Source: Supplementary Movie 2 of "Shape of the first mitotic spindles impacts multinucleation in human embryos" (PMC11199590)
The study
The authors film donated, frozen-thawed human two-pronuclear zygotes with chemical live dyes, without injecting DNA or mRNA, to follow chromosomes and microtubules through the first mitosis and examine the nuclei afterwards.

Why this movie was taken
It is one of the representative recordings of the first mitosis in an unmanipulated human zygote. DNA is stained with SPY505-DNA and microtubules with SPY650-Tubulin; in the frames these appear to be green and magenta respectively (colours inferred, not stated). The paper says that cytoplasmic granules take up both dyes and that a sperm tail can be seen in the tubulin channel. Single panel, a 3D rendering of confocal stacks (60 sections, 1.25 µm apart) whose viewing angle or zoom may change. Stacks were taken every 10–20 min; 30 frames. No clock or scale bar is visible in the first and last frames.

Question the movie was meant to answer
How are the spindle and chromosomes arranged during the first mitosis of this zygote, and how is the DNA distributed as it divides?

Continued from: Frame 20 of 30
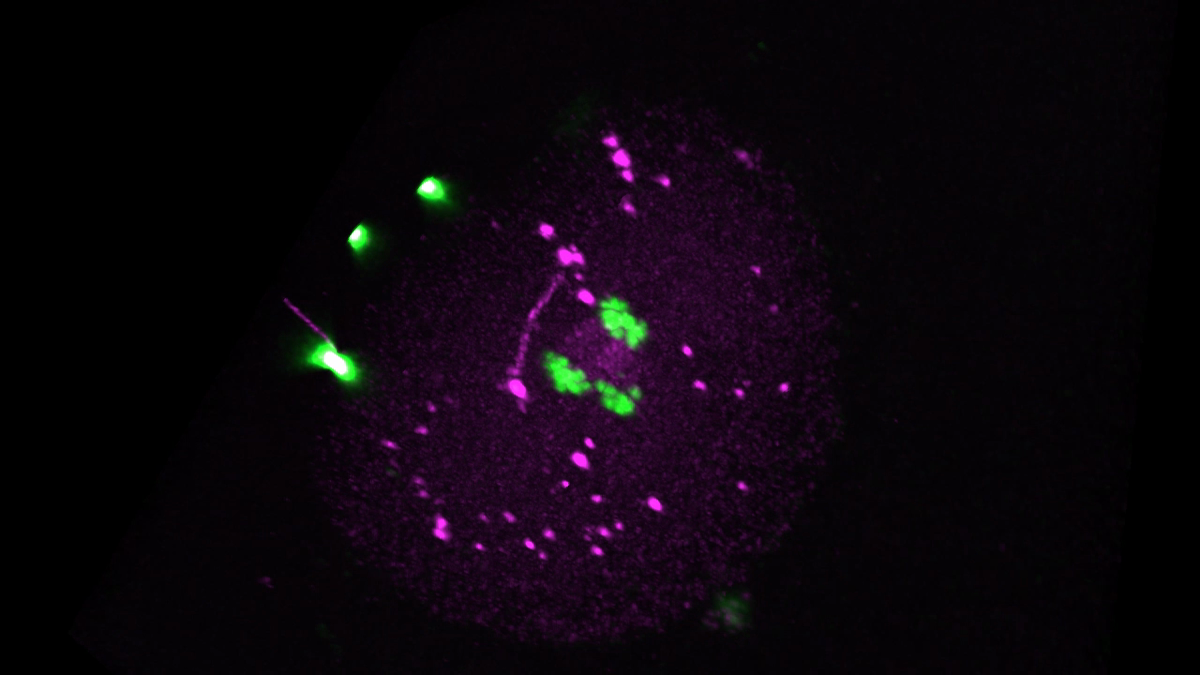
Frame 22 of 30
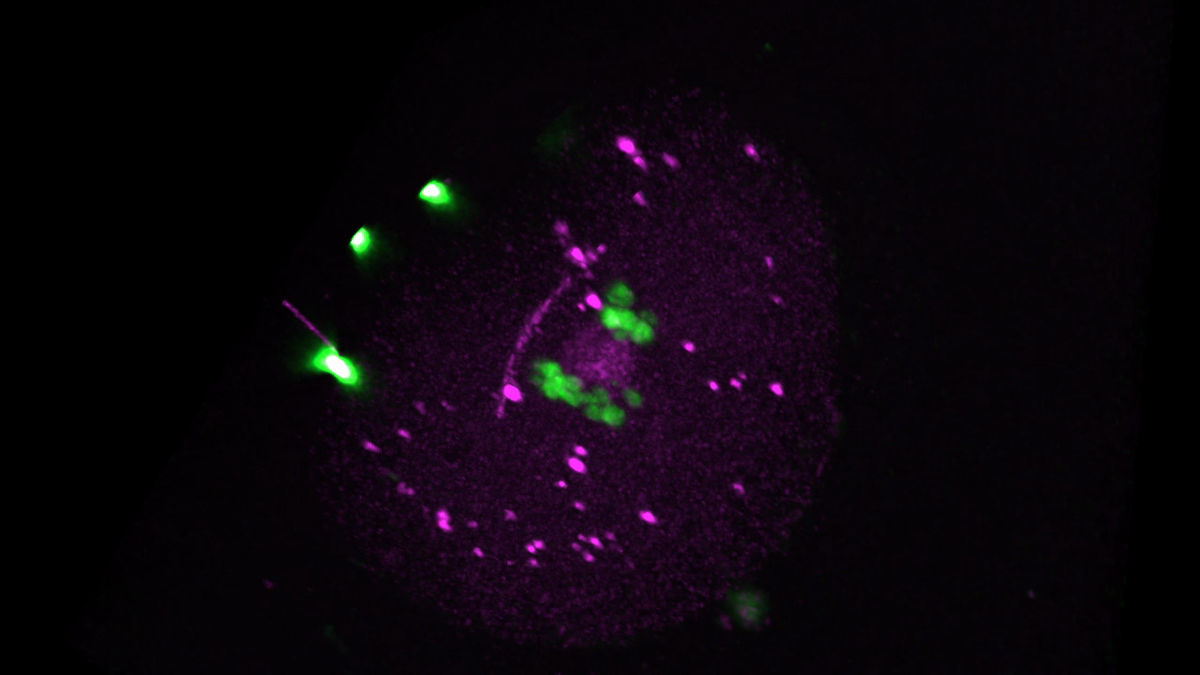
The zygote has probably entered telophase, with its chromosomes starting to decondense and rebuild nuclei as several small lobes rather than smooth masses. Since the previous note every SPY505-DNA set has become dimmer, softer-edged and swollen into rounded beads; this is one stack interval, because the frame between repeats the earlier stack. In other early embryos, envelope can form around individual chromosomes or small groups before these fuse, which would give this look; no envelope is labelled here, so this remains a guess.

The two sperm-side sets now form an almost continuous chain, so they may end up in one shared, lobed nucleus despite having been pulled to separate poles. A small lobe stays apart at the outer end of that chain, and another round one sits at the far edge of the broad-pole set. Either could become a micronucleus or still merge. SPY650-Tubulin haze remains strong between the sets, consistent with a central spindle that could help position cleavage. On the side facing the attached sperm, the zygote's edge now dips inward roughly level with the broad-pole set, probably the start of a one-sided furrow, although tilt of the cell could exaggerate it.

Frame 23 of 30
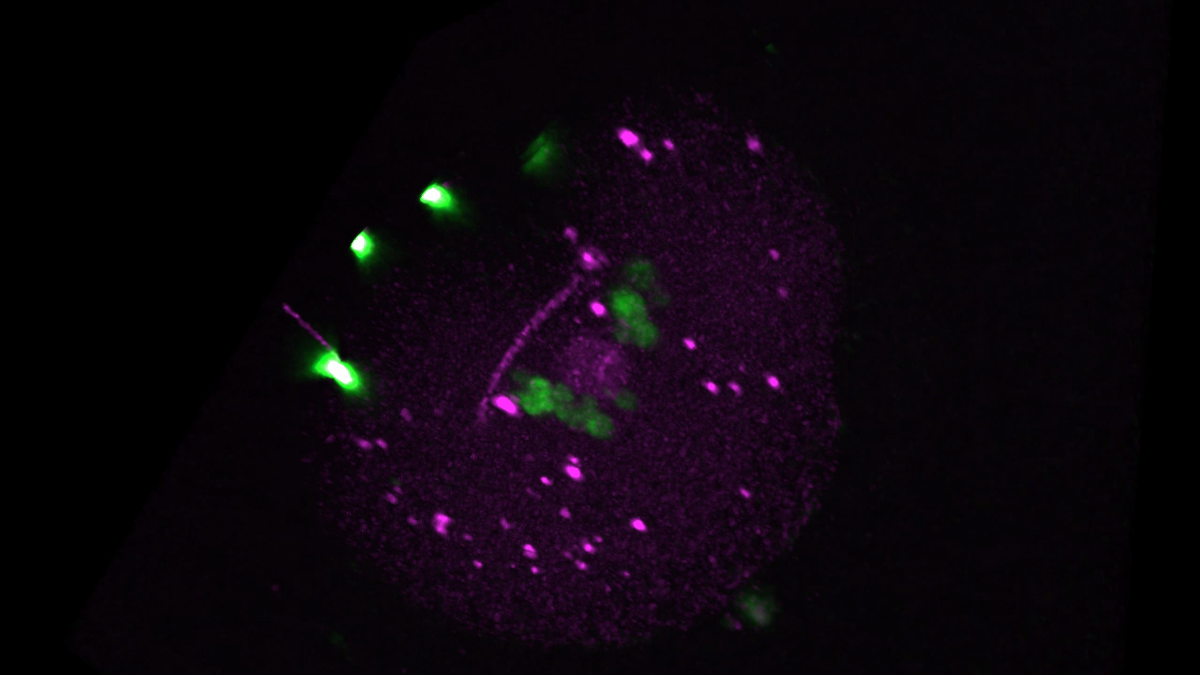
The zygote is continuing telophase and has begun cytokinesis, while decondensing its chromatin as clusters of small lobes. The dip in its edge on the side of the attached sperm has deepened within one interval into a clear notch level with the broad-pole set, so a cleavage furrow, presumably driven by cortical actomyosin, is cutting in from that side first. The opposite edge is still nearly smooth.

SPY505-DNA in every set has become dimmer and the lobes larger and softer, while the presumed extra sperm stay bright, so chromatin swelling explains this better than fading dye. Some lobes look slightly paler inside than at the rim, as expected if each is becoming a small envelope-bound vesicle, although no envelope is labelled. The broad-pole set and the sperm-side chain have moved farther apart, their separation growing by roughly 30%, and SPY650-Tubulin haze still fills the space between, so central-spindle microtubules are probably still pushing. The two sperm-side sets remain one lobed chain, which strengthens the idea of a shared nucleus. The small lobe beyond that chain and the outer lobe of the broad-pole set have not merged inward, making micronuclei or multilobed nuclei more likely.

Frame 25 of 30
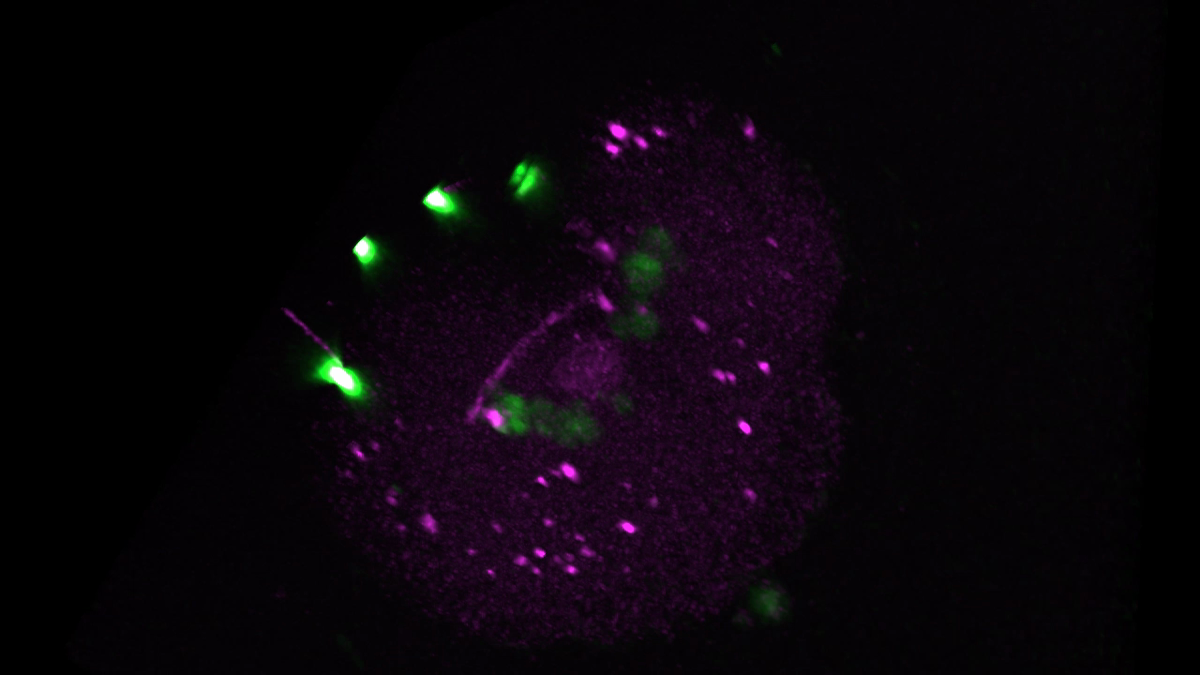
The zygote is continuing cytokinesis and decondensing its chromatin, and it is probably rebuilding several nuclei rather than one per daughter. The furrow on the side of the attached sperm has cut deeper, and a shallow notch has now appeared on the opposite edge, roughly level with the central tubulin patch, so the constriction is closing from both sides and the cytoplasm around the broad-pole set is rounding up. The frame between repeats the earlier stack, so this is one interval's change.

SPY505-DNA in every set became dimmer and its lobes broader and softer, while the presumed sperm outside stayed bright. The broad-pole set now has a gap between a lower lobe and the main group, so its parts may be sealing in separate envelopes. The sperm-side chain is split between a brighter lobe at one end and a paler, more swollen remainder, which weakens my idea of one shared nucleus. The small lobe beyond it is fading but still apart, making a micronucleus more likely. SPY650-Tubulin haze persists as a compact patch between the sets, which moved farther apart as nearby granules shifted too.

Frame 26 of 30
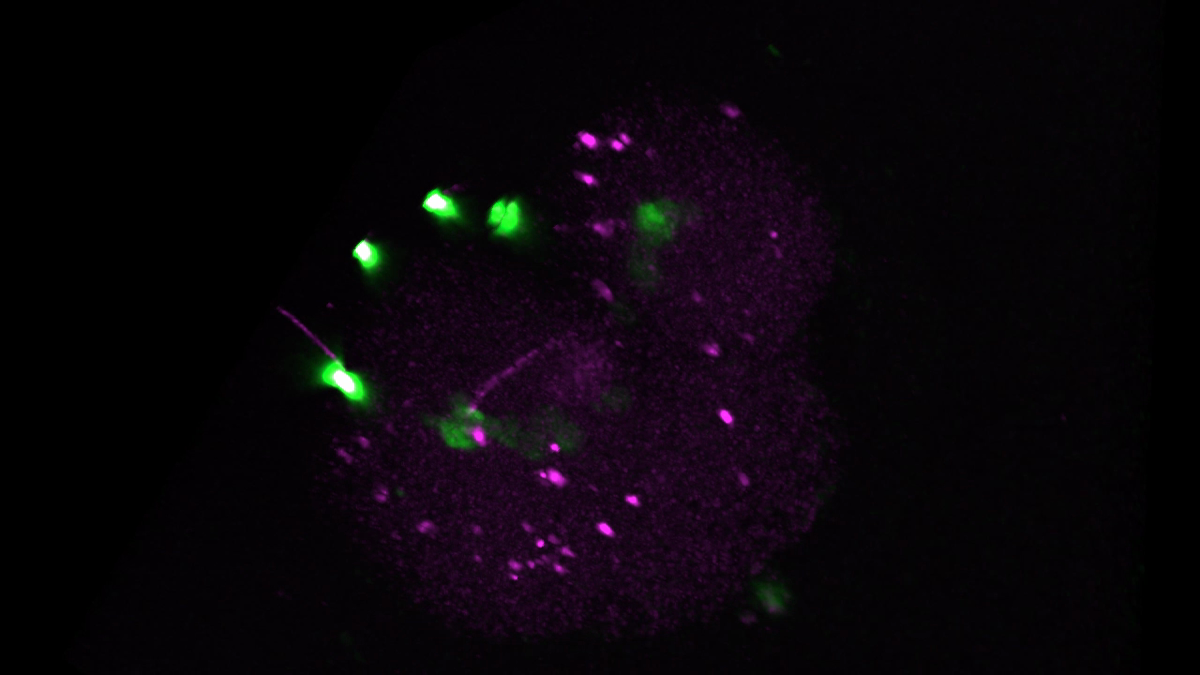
The zygote is well into cytokinesis. Its edge is now deeply indented on both sides between the broad-pole DNA and the sperm-side chain: the long-standing furrow on the sperm side has deepened, and the notch opposite has grown from shallow to obvious, leaving the broad-pole end as a rounded body on a wide neck. A contractile actomyosin ring, unlabelled here, would explain this. If this furrow completes alone, one cell would inherit the broad-pole set and the other both sperm-side sets, giving very unequal genomes; a further furrow remains possible.

The broad-pole set and the brighter sperm-side lobe have moved clearly apart, probably through central-spindle or aster forces plus cytoplasmic flow. SPY650-Tubulin haze persists between them, but is fainter. SPY505-DNA has not followed evenly: the broad-pole set trails a pale lobe, with a fainter piece near the furrow, and the small sperm-side lobe remains separate. These may become micronuclei. The DNA-positive pair outside shifted toward the indentation while the presumed sperm stayed put, so it may be polar-body material.

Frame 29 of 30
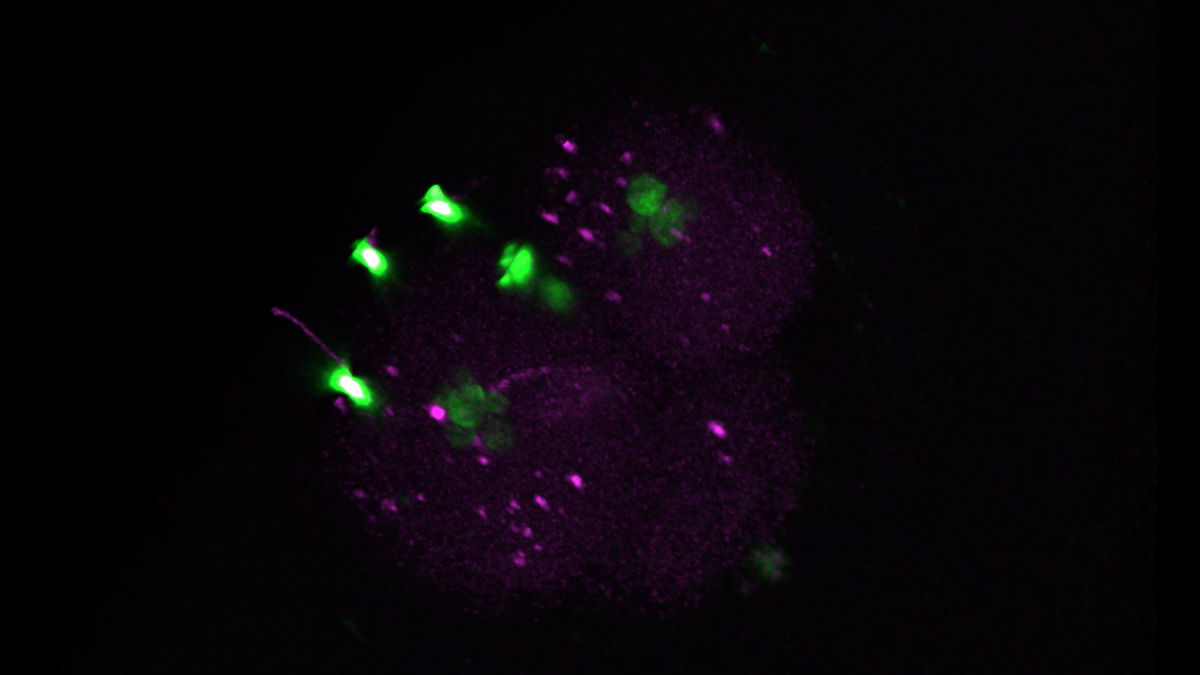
The zygote is cleaving into three bodies rather than two. The furrow around the broad-pole body has nearly closed, and over these two intervals a second cleft has split the lower cytoplasm: a dark boundary runs from the main furrow to a new notch at the far edge, separating a body that holds the sperm tail and the sperm-side DNA from one that shows granules but no detectable nuclear DNA. Three poles can set up three furrows; here the third body apparently formed without keeping a chromosome set. Anucleate blastomeres are also found after multipolar zygotic division in cattle [PMC9528162]. Complete abscission cannot be confirmed.

The stretched sperm-side chain drew its paler far part away from this third body and gathered into a compact bunch of rounded beads, so both sperm-side sets are probably in one cell, possibly as adjoining micronuclei. The broad-pole set drew in its trailing lobe and resolved into several round SPY505-DNA bodies, and the piece near the furrow moved up to join it. The small separate lobe has faded almost out of detection near the point where the three bodies meet. SPY650-Tubulin haze has thinned, as expected when the central spindle disassembles. A rounded DNA body beside the presumed polar-body pair has probably rotated into view.

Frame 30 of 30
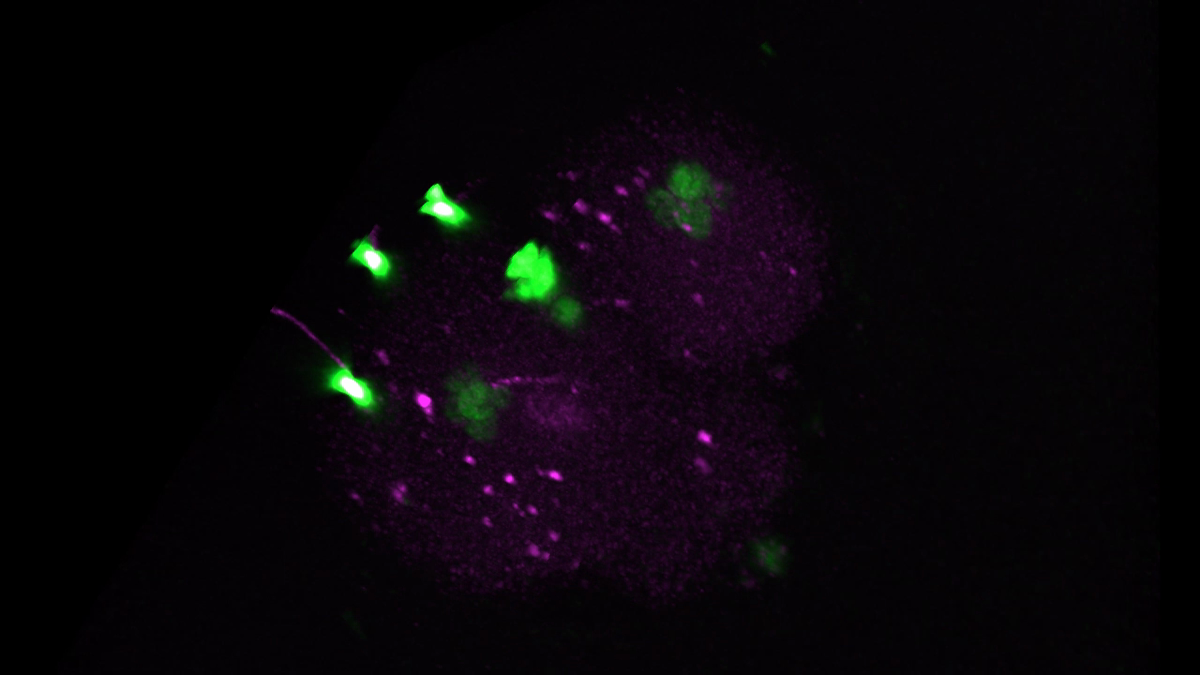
The zygote ends the movie as three cell bodies, of which only two hold a visible nuclear cluster. The cleft between the two lower bodies persists, with a clear notch at the outer edge, and SPY505-DNA shows no nucleus in the third body; very faint DNA or material outside the imaged depth cannot be excluded. Over this last interval, the broad-pole cluster moved farther from the furrow and drew in its scattered lobes. Its bright body dimmed toward its neighbours, suggesting continued decondensation. The sperm-side beads became tighter and less distinct, as if pressed together or fusing, though changed orientation could also blur them. Both clusters stay lobed, whereas an embryo with bipolar segregation in the same study rebuilt one round nucleus per daughter.

SPY650-Tubulin has brightened again in a compact patch beside the sperm-side cluster and near the sperm tail. In that bipolar embryo the patch stayed between the nuclei in the furrow; here it has moved inside one cell. This may be a displaced spindle remnant or a new interphase microtubule array. The bright polar-body-like DNA looks larger, probably through rotation.

Overall, a three-armed plate split into three sets, two of which apparently ended up in one cell, so unequal genomes are likely. Chromosome numbers, nuclear sealing and abscission remain unknown.

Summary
The human zygote gathers two pronuclear genomes onto microtubules, holds their chromosomes between poles, then releases the sisters to be pulled apart. Here it began with condensing chromatin in two territories (frame 1, time 0). The envelopes probably broke down by frame 4 (about 0.5–1 h), and the clusters joined into a ragged band by frame 6. A small third tubulin focus was present from frame 5, and a third chromosome arm appeared by frame 10 (1.5–3 h) and persisted, with SPY650-Tubulin wedges between all three arms, so the spindle was most likely tripolar. The plate loosened at frame 16 (2.5–5 h) and by the next frame had split into three sets, with no sign that the extra pole was corrected first. The sets swelled into lobes from frame 22 (3.2–6.3 h), while the two sperm-side sets formed one chain. An edge dip on one side at frame 22 was a clear furrow by frame 23 (3.3–6.7 h), and a second cleft divided the lower cytoplasm by frame 28 (3.8–7.7 h). At the end (4.2–8.3 h) there were three cell bodies, two with a lobed nuclear cluster and one with no visible DNA. Frames 18, 21, 24 and 27 repeat the stack before them and are not counted as time.

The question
The movie answers much of it. The spindle most likely had three poles, with chromosomes in a three-armed plate (frames 10–15), although tubulin staining was weak; two large masses dominated early, but a third focus was there from frame 5. The DNA separated into three sets, of which the broad-pole set held roughly 40% of the projected DNA signal and the two nearer the sperm tail roughly 33% and 25%. Those two stayed close, linked by a narrow strand, and then gathered in one cell body, the third set in another (frames 26–30), leaving a third body apparently without a nucleus. Distribution was therefore probably unequal. Not answered are chromosome numbers, parental origin, whether small outlying lobes became micronuclei, nuclear sealing, and completion of cleavage, because no kinetochore, envelope or membrane marker was used.

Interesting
First, the probable sperm tail ended near one pole during prometaphase and metaphase (frames 4–16) and remained inside the zygote to the end. Earlier work found the sperm axoneme at one spindle pole, with its attached centriole active in bovine zygotes [PMC5992222]. The third focus appeared away from the tail, so it need not come from splitting of that pole. Confidence is moderate for the association and low for the origin of the third pole. Centrin and pericentrin staining soon after envelope breakdown would test it.

Second, three chromosome sets and three cell bodies did not match one to one: two sets shared one cell and the third body seemed empty. The sperm-side sets barely parted after early anaphase, so little force between them may have let them gather on one side of the second cleft. Anucleate blastomeres are common in multipolar bovine zygotes [PMC9528162]. Confidence is high for three bodies, moderate for the sharing and for the empty cell. Membrane dye, longer imaging and single-cell sequencing would test this.

Third, decondensing sets became beads (frames 22–30), whereas an embryo with bipolar segregation in the same study formed one round nucleus per daughter. Chromosomes far from their neighbours may have built separate envelopes. Confidence is moderate for lobing and low for separate nuclei. Lamin and nuclear-pore staining with optical sections would distinguish lobes from micronuclei.

